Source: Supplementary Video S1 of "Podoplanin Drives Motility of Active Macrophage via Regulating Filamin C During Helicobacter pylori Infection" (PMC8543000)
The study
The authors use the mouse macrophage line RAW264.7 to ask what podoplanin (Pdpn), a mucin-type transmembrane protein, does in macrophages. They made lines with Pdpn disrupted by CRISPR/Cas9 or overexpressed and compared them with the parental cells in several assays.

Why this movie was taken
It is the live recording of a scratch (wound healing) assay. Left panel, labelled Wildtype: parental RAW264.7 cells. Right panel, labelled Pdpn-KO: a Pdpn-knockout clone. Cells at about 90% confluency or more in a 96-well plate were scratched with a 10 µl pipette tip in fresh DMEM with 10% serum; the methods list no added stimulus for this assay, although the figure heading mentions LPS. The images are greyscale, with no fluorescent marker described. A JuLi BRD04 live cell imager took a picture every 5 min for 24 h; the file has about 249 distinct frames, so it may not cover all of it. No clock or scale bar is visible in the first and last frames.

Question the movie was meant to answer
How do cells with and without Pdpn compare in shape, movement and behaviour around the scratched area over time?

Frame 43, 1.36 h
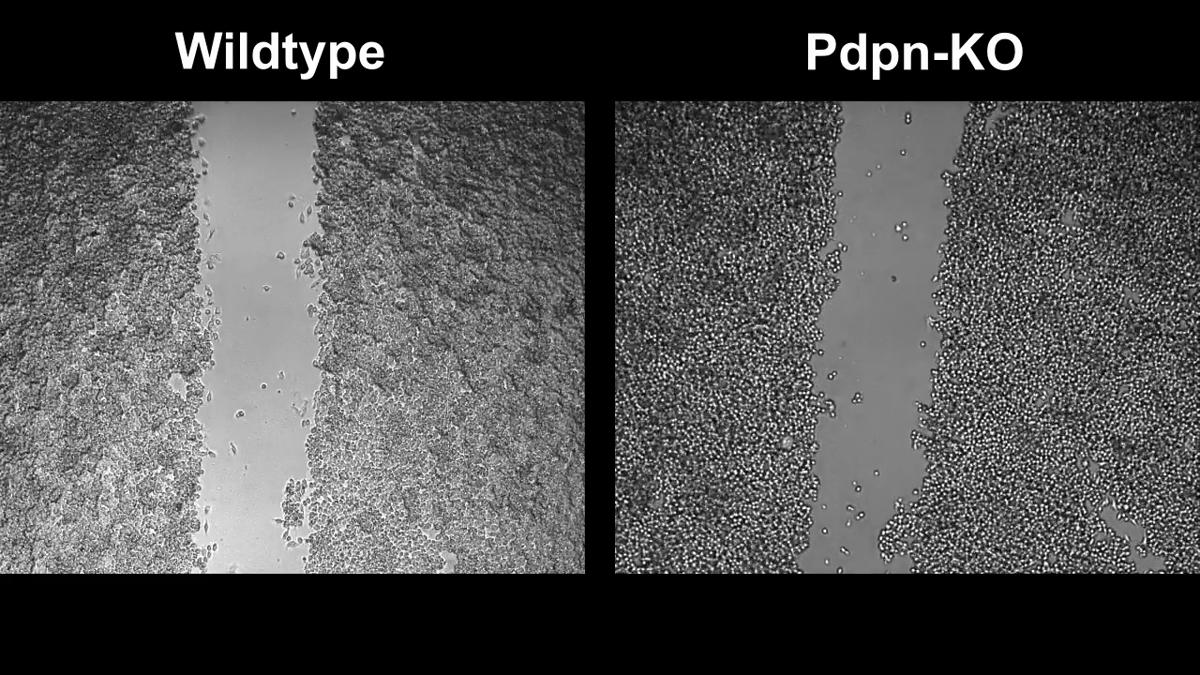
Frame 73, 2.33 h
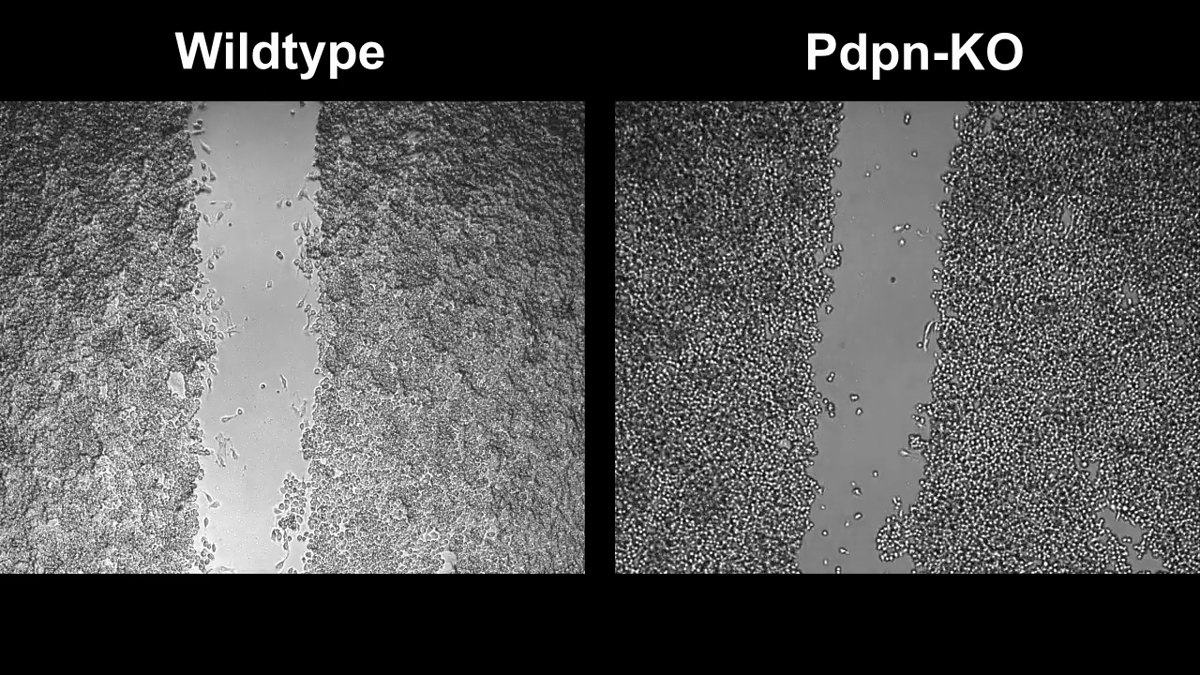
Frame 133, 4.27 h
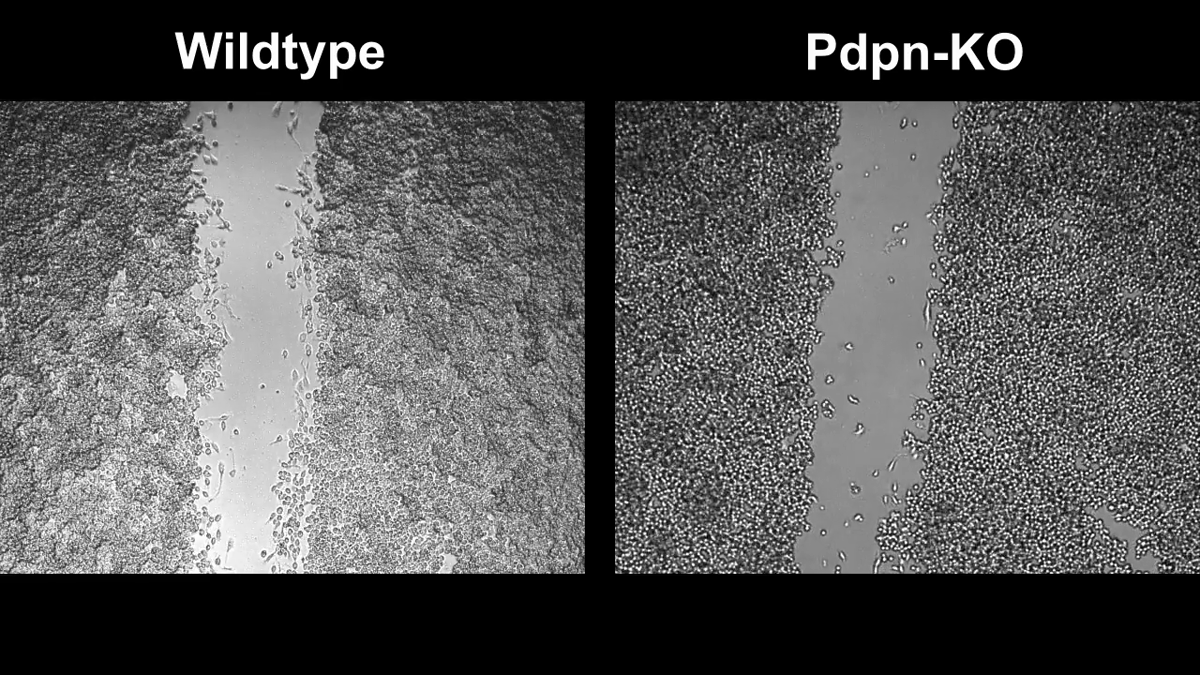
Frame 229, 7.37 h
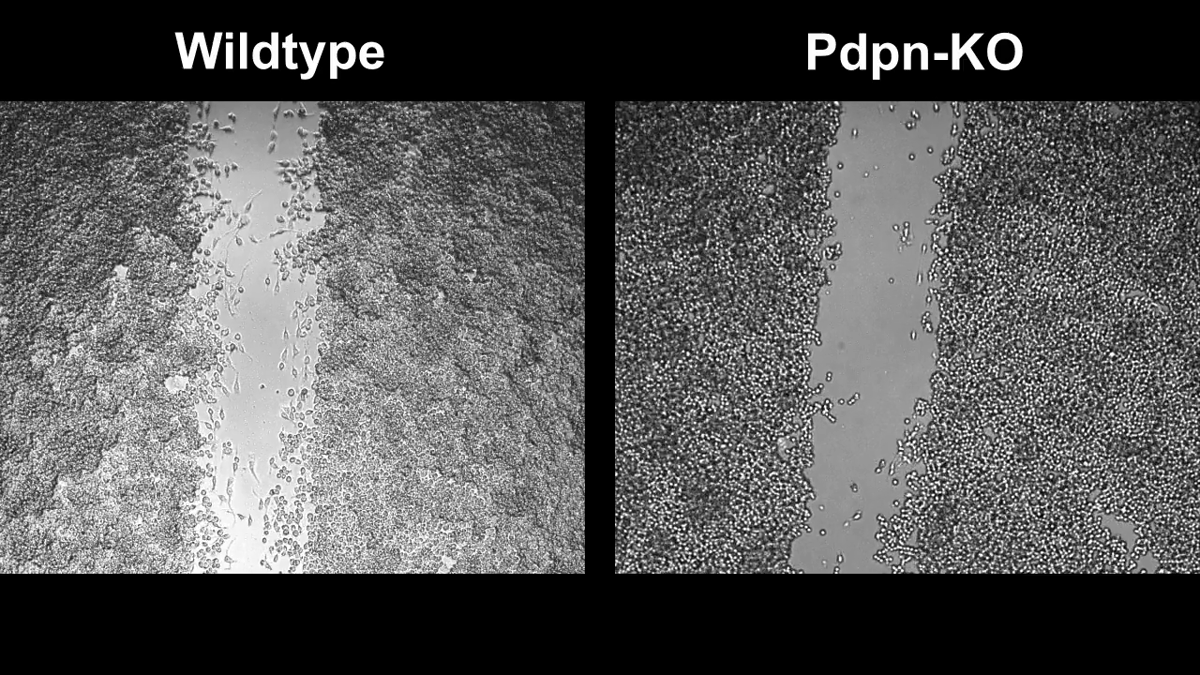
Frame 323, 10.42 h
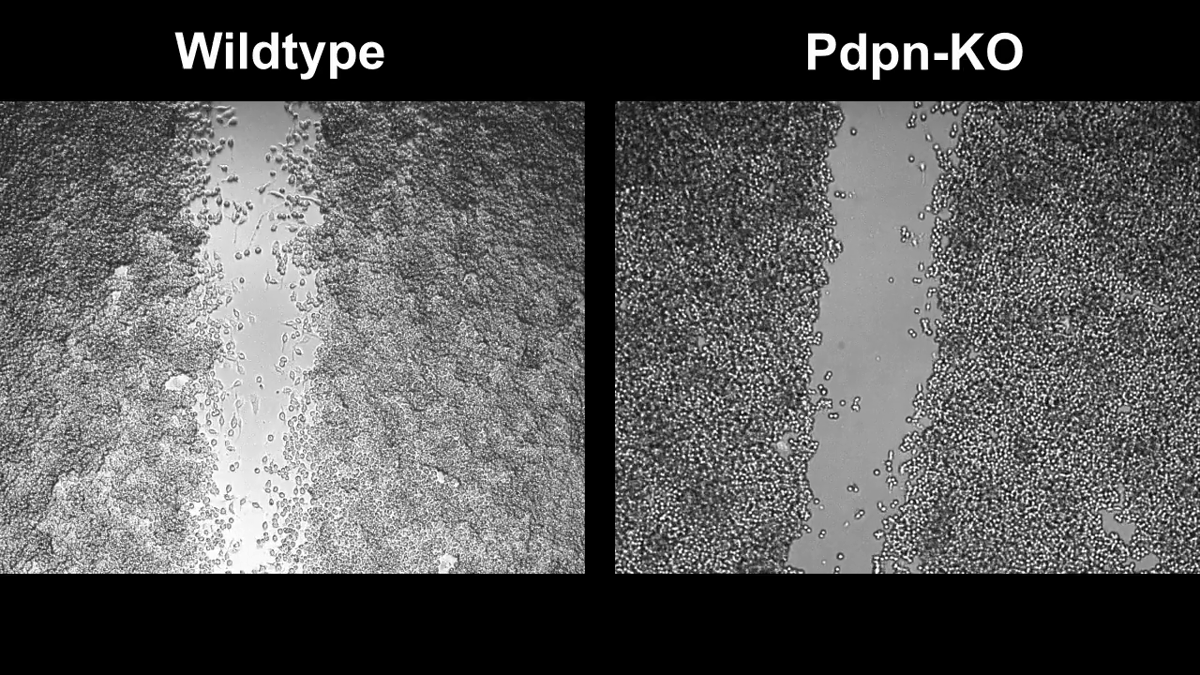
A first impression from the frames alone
Wild-type cells disperse singly and occupy the gap; knockout cells can elongate and crawl but rarely leave their margin. Frames: from about 2 h, wild-type cells loosen from both edges and scatter through the gap, leaving about a fifth of the area open. The knockout gap keeps about two thirds open, with a nearly empty centre. Knockout cells nevertheless flatten, become slender and sometimes travel far. Inference: the deficit lies in how often cells leave the crowd or keep travelling, not in the basic motility machinery. Podoplanin is known in other cells to bind ezrin/moesin and influence RhoA, so altered cortical tension, adhesion or polarity is plausible. Caveats are one clone, one field, different sheet texture and different focus. The direction also differs from the bone-marrow macrophage result cited in the notes.

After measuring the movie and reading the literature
Knockout macrophages rarely fill the scratch or travel
In one film of one well each, normal mouse macrophages scatter into a scratch while cells of a podoplanin-knockout clone mostly stay near its edges, and the few knockout cells already lying in the bare area also travel less, although some can stretch out and crawl.

Three limits come first. The rate at which cells leave the margin, the heart of the first reader's inference, could not be counted because wild-type cells touch and merge with the sheet. Cause cannot be tested in a film of one well of one clone. And the cleanest motility test, objects in the gap from the first images, is too small: 2 of 4 wild-type and 0 of 7 knockout tracks travelled more than 3 px per half hour.

The observation itself holds. By 20.5 h the wild-type gap is 30% open, split into small pieces, with its central third 44% covered; the knockout gap is 68% open, in one large piece, with a centre 9% covered. Wild-type filling is fast then slows, while the knockout advances steadily, mostly from the right, and is the faster at the end. Some knockout cells do stretch and crawl.

The reading is only partly supported. If knockout cells merely failed to leave, those in open space should travel normally. Among single cells resolved in the first 10.8 h, 20 of 24 wild-type tracks but 2 of 14 knockout tracks exceeded 3 px per half hour; near objects originally in the gap it was 8 of 11 against 0 of 16. Tracks can repeat a cell, and wild-type tracks may favour cells that left because they were motile. Similar edge turnover in both panels and a first tracker that admitted debris went against this reading. I put reduced travel as part of the difference at 65%, and a departure-only defect at 15%. Isolated knockout groups gained cells while staying put, but division and joining were not separated.

Podoplanin as the cause is uncertain. No podoplanin protein was detected in uninfected RAW264.7 cells; the methods list no stimulus, although the figure heading says LPS. The panels diverge within 2-4 h. A clonal or culture difference is at least as likely. In favour of podoplanin, a second mutant clone was intermediate in a stimulated transwell test and overexpression increased filopodia. Podoplanin-deficient primary macrophages closed scratches normally.

The source paper already states and plots the result: about 68% against 36% closure, with knockout cells described as nearly static and round. What remains is minor: numbers for resolved cells and a crawling minority. Useful tests are tracked nuclei in several clones, Cas9 controls and a rescue, at matched density, with podoplanin measured during the assay.

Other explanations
Two separate questions. Behaviour: (a) reduced travel as well as departure, about 65%; (b) departure-specific defect with normal free motility (first reader), about 15%: slow knockout tracks speak against it, but the start-only comparison (2 of 4 versus 0 of 7) does not exclude it, and elongated windows at 0-4 h had similar medians (3.5 px knockout, 3.8 px wild type, about 7 and 4 windows); (c) undecided or selection in the tracks, about 20%.
Cause (untested): (a) clone or culture effect unrelated to podoplanin, about 45%. For: one knockout clone filmed, no podoplanin protein detected in uninfected cells, sheets already look different at frame 1, no rescue of the scratch assay found, podoplanin-deficient primary macrophages closed scratches normally. Against: a second mutant clone was intermediate in the stimulated transwell test, overexpression increased filopodia. (b) Loss of podoplanin, induced by scratch, handling or an unlisted LPS stimulus, about 35%: figure heading says LPS-stimulated, methods list none; divergence by 2-4 h precedes the first reported mRNA rise at 6 h of infection, though low basal mRNA exists. (c) Different density, substrate or focus between wells, about 15%: gap widths match, but sheet density was not measured. (d) Imaging or segmentation artefact, under 5% for gap occupancy; higher for track speeds.

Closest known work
PMC8543000 (source, opened) is the nearest: same film, same main result, knockout already called nearly static. Left as new: only numbers for resolved objects and note of a crawling minority. PMC8215360 (opened by passages): podoplanin-deficient bone-marrow macrophages showed no significant change in scratch closure, which differs from this clone (no change, not the opposite sign). PMC3261183 (opened by passages): WASp-deficient RAW/LR5 protrusions start late and do not persist; different gene and assay. PMC5995401 (opened by passages): RAW264.7 traits change at high passage; general caution, not migration. PMC8848349 (opened): funding correction only. PMC6337816 and PMC7310449 (abstracts only): podoplanin promotes carcinoma migration or motility.

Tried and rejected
Checks included a border strip in the gap region; their fractions are not used. A check's first tracker, admitting specks and debris, gave similar 1 h medians at 0-7 h (0.7 px wild type, 0.9 px knockout), against my reading; excluding debris reverses this. In a check the two filters named area and AR used swapped columns and are void; a check repeats them correctly: single cells of area 50-100 px, 14 of 18 versus 2 of 11; rounded single cells, 6 of 8 versus 2 of 13. Debris and groups were marked by one unblinded look at the a check gallery. Detached-object counts do not measure departure: wild-type cells touch and merge with the sheet (3 objects wild type, 6 knockout at the end). Mask turnover over 15 min was similar (0.52 to 0.18 wild type, 0.46 to 0.14 knockout), so knockout edges are not frozen. My earlier statement that isolated knockout cells mostly divide in place is withdrawn: groups gain cells while staying, but a flattened cell is also seen moving beside and touching one, so division and joining were not separated or counted. A knockout-only lag to 8 h, seen in Figure 2A, is weak in this film.

